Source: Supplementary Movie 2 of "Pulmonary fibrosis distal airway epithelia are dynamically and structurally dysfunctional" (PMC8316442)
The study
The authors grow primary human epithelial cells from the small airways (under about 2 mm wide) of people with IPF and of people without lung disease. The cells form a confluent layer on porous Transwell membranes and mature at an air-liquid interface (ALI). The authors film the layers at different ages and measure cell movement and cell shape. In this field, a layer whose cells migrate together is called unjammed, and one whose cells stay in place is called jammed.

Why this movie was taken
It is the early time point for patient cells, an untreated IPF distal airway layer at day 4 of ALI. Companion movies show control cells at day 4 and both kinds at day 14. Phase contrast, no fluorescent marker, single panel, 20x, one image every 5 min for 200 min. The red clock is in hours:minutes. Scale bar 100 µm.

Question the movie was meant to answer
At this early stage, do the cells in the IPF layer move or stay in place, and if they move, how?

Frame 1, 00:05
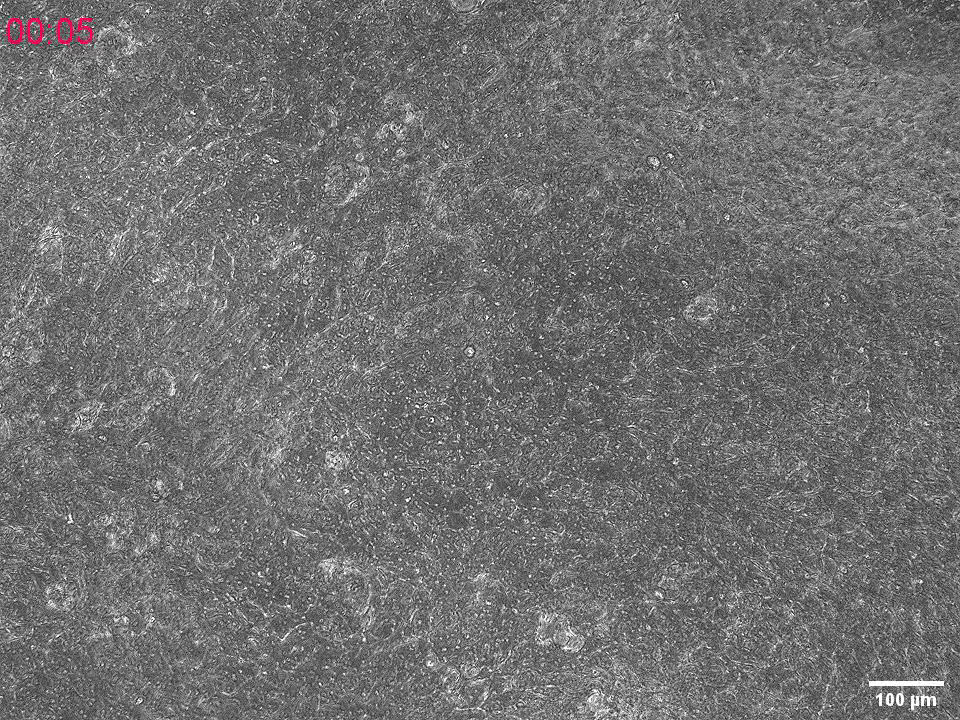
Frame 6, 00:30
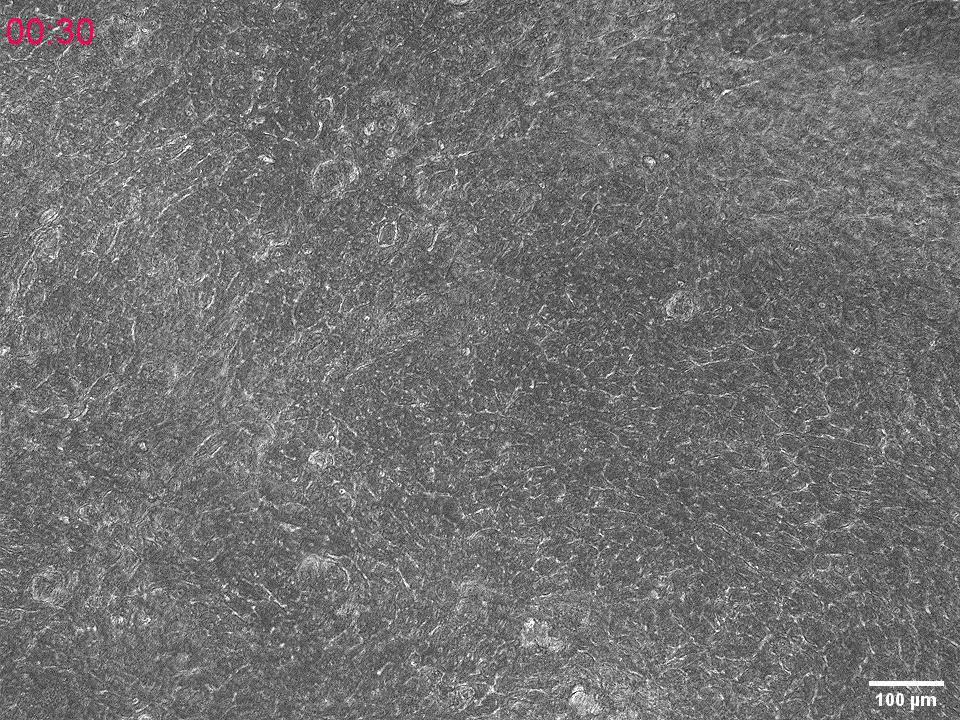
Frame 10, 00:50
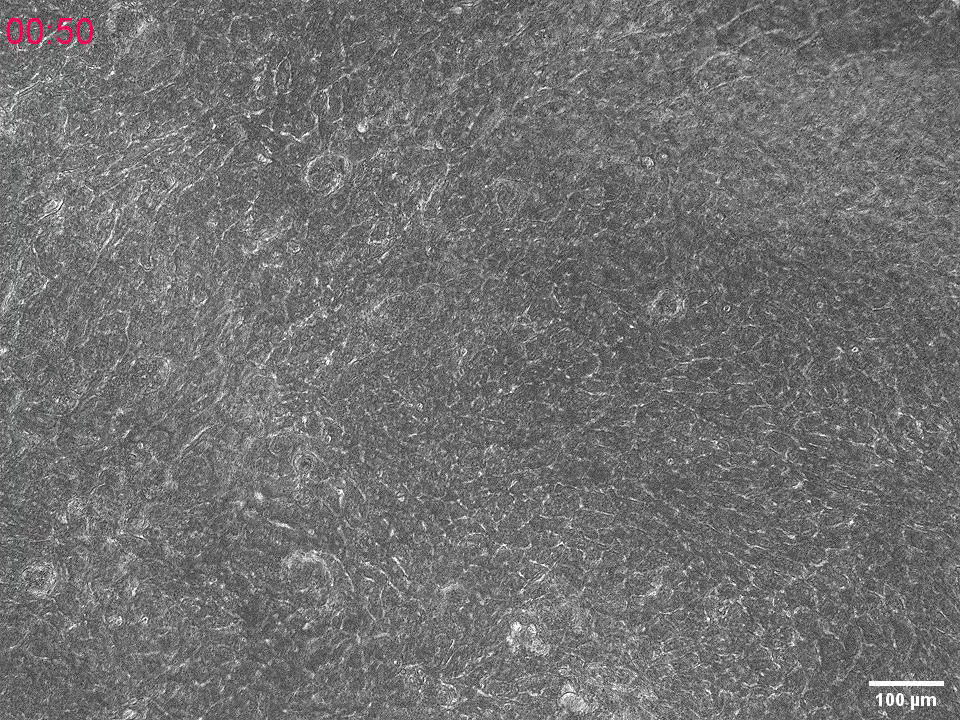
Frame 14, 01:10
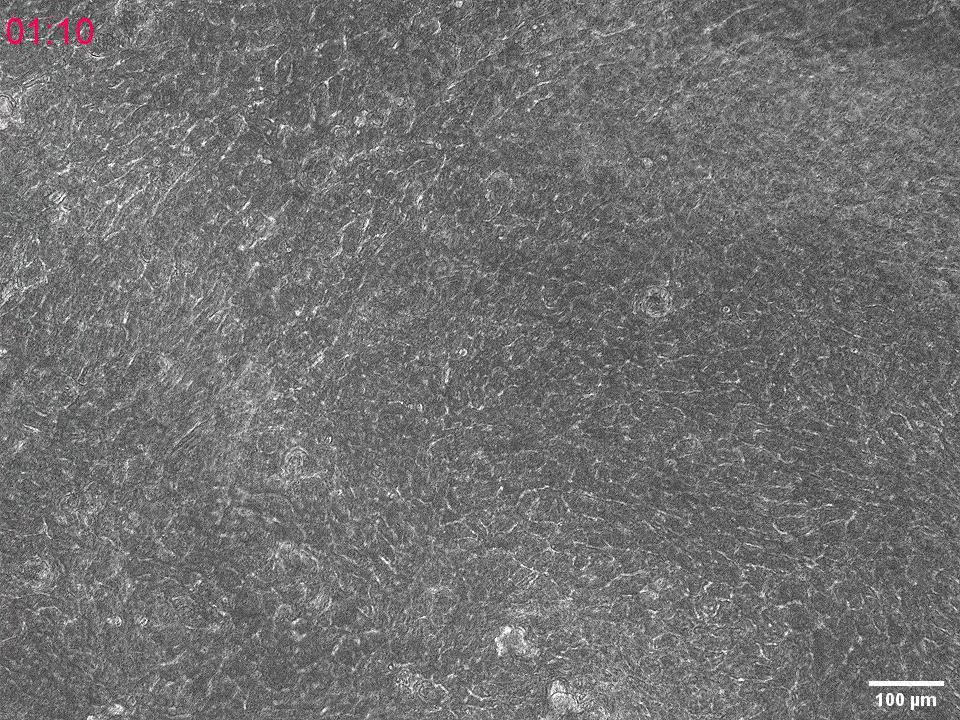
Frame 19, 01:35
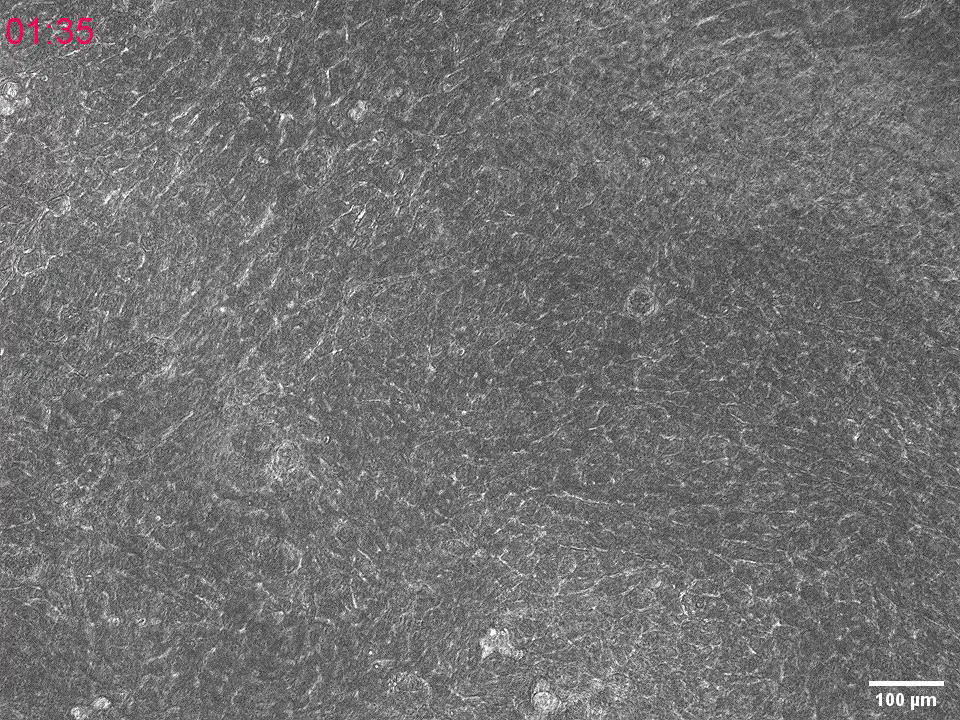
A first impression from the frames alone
A compact granular body changes into a concentric ring with a dark centre while its path turns. Frames: the body starts as a compact bright granular spot (frames 1-6), becomes concentric rings (about 8-16), gains a broad granular halo with streaks spreading from it (17-26), and is a sharp ring with a clear centre by 32-37, before dimming in 38-40. It first travels along the lower stream with almost no sideways motion (to about frame 19), then veers toward the heading of the streaked region. The notes treat flow headings as fixed by region; this looks like one object passing from one heading to the other. Inference: cells may be mounding, opening a lumen or beginning extrusion where flow and alignment turn. Such a site could be a defect in cell alignment, and in other epithelia extrusion concentrates at comet-shaped defects. Focus drift may cause part of the change in appearance, but not the turn.

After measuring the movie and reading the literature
Drifting ring-shaped body turns with the cell stream
In one moving layer of airway cells from a patient with lung fibrosis, one small grainy body comes to look like a ring with a dark middle while it is carried, roughly with its neighbours, round a bend in the stream; a second ring rides a straight stream, so the bend is not needed for a ring, and what the body is remains untested.

One body in one movie was tested. The patient airway layer streams left on the right side and upward on the left, and the body sits where the streams meet. It begins as a compact granular spot, passes through a faint concentric stage with a ragged halo, and is a dark-cored ring by about frames 29-37. The core falls 50 grey levels relative to its rim; 0 of 564 points carried with the flow change as much. The sequence is not steady: the core brightens again near frame 26.

The turn is real. Three fixed specks reveal a stage drift of 12 px left, but only 2 px vertically. After correction the body heads left, then rotates to 63 degrees upward. It moves roughly with nearby cells. Integrating the measured flow brings it within 12 px after a 70-px path, but predicts a 39-degree turn where 57 is seen, so transport is mainly rather than exactly passive.

A bend is not needed for a ring. A second ring rides a nearly straight stream with no convergence. One control day-4 body also widens into a ring, less cleanly because it was ring-like at the start. None was recognised in sampled frames of three later movies. These counts cannot say whether the bend affected this particular body.

Focus may explain part. Membrane pores fade by about half in both day-4 movies. One profiled speck blurs but keeps a bright centre, and the second ring changes in the opposite direction. A tall body may defocus differently, so focus alone is not excluded.

The reader suggested a comet defect. A detector checked on synthetic textures instead finds a trefoil 25-67 px away in all five windows at 24-px smoothing; comets are 71-103 px away. Only 2-3% of advected points stay so close at 16-24 px, but the trefoil disappears in one or two windows at 28-40 px. Other rings show no consistent defect sign. Earlier maps had the sign inverted. Convergence is weak.

Published work links extrusion to both defect kinds, more to comets, and domes are ordinary. The paper shows migration averages, not these bodies; its day-4 average speed is about a third of mine, unexplained.

Seen: a change of look and a turn with the stream. Untested: identity and cause, since no z-stacks exist here. Verdict: probably an ordinary embedded structure, with a fragile one-case defect hint.

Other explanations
1. Focus drift alone makes the ring (0.3). For: pores fade throughout, and C1 changes under the same fade. Against: the speck keeps a bright centre and R2 changes the other way. A tall body may defocus unlike a flat speck, so not excluded.

2. The defect or bend causes a mound, lumen or extrusion (0.07). For: trefoil within 25-67 px in 5 of 5 windows at 24 px, mild late convergence. Against: lost above 24 px; it is not the comet named; present before the dark core; of the other 3 rings, R5 sits by a comet (7-35 px), R2 is by a comet only in the first window (33 px), and R3 is near a pair only once, at 20 px smoothing, last window. C1 lies 52-269 px from comets.

3. Loose debris on top (0.1). For: first-third heading and second-third speed differ from the cells. Against: it otherwise moves with them, and cell edges radiate from it in frames 34-40.

4. Stage drift makes the turn: excluded, 2 px against about 37 px in y.

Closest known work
Nearest opened: PMC10112887, a 3-D phase-field model linking extrusion to +1/2 and -1/2 defects; it cites Saw et al. 2017 for a strong link with a subset of +1/2 and a weaker one with -1/2. Same: a candidate body near a half-integer defect. Left as new: at most one body beside a trefoil in a patient airway layer, with extrusion unproven and smoothing-dependent.
PMC10690596 (opened): confluent epithelia form fluid-filled domes. Same: a dome is a plausible identity. Differs: stiffness study, no defect or migration link in what I read.
PMC7542457 (abstract only): unjammed primary bronchial cells align into migratory packs; no ring bodies mentioned.
PMC13768340 (abstract only): dispersed nucleation of multilayers, with defects among known triggers; not airway movie data.

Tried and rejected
Fixed-pattern gauge of drift and focus: unusable because the stage drifts. Pore-count correlation and autocorrelation drift returned nan; pores were recounted, drift taken from specks, no focus correlation obtained. Comet match in checks was a sign error in my labels; checks supersede them. Strong convergence: not found. Defect distances with a 34-px mask are unreliable because masking removes the texture; they vary, even giving a comet at 8 px once.

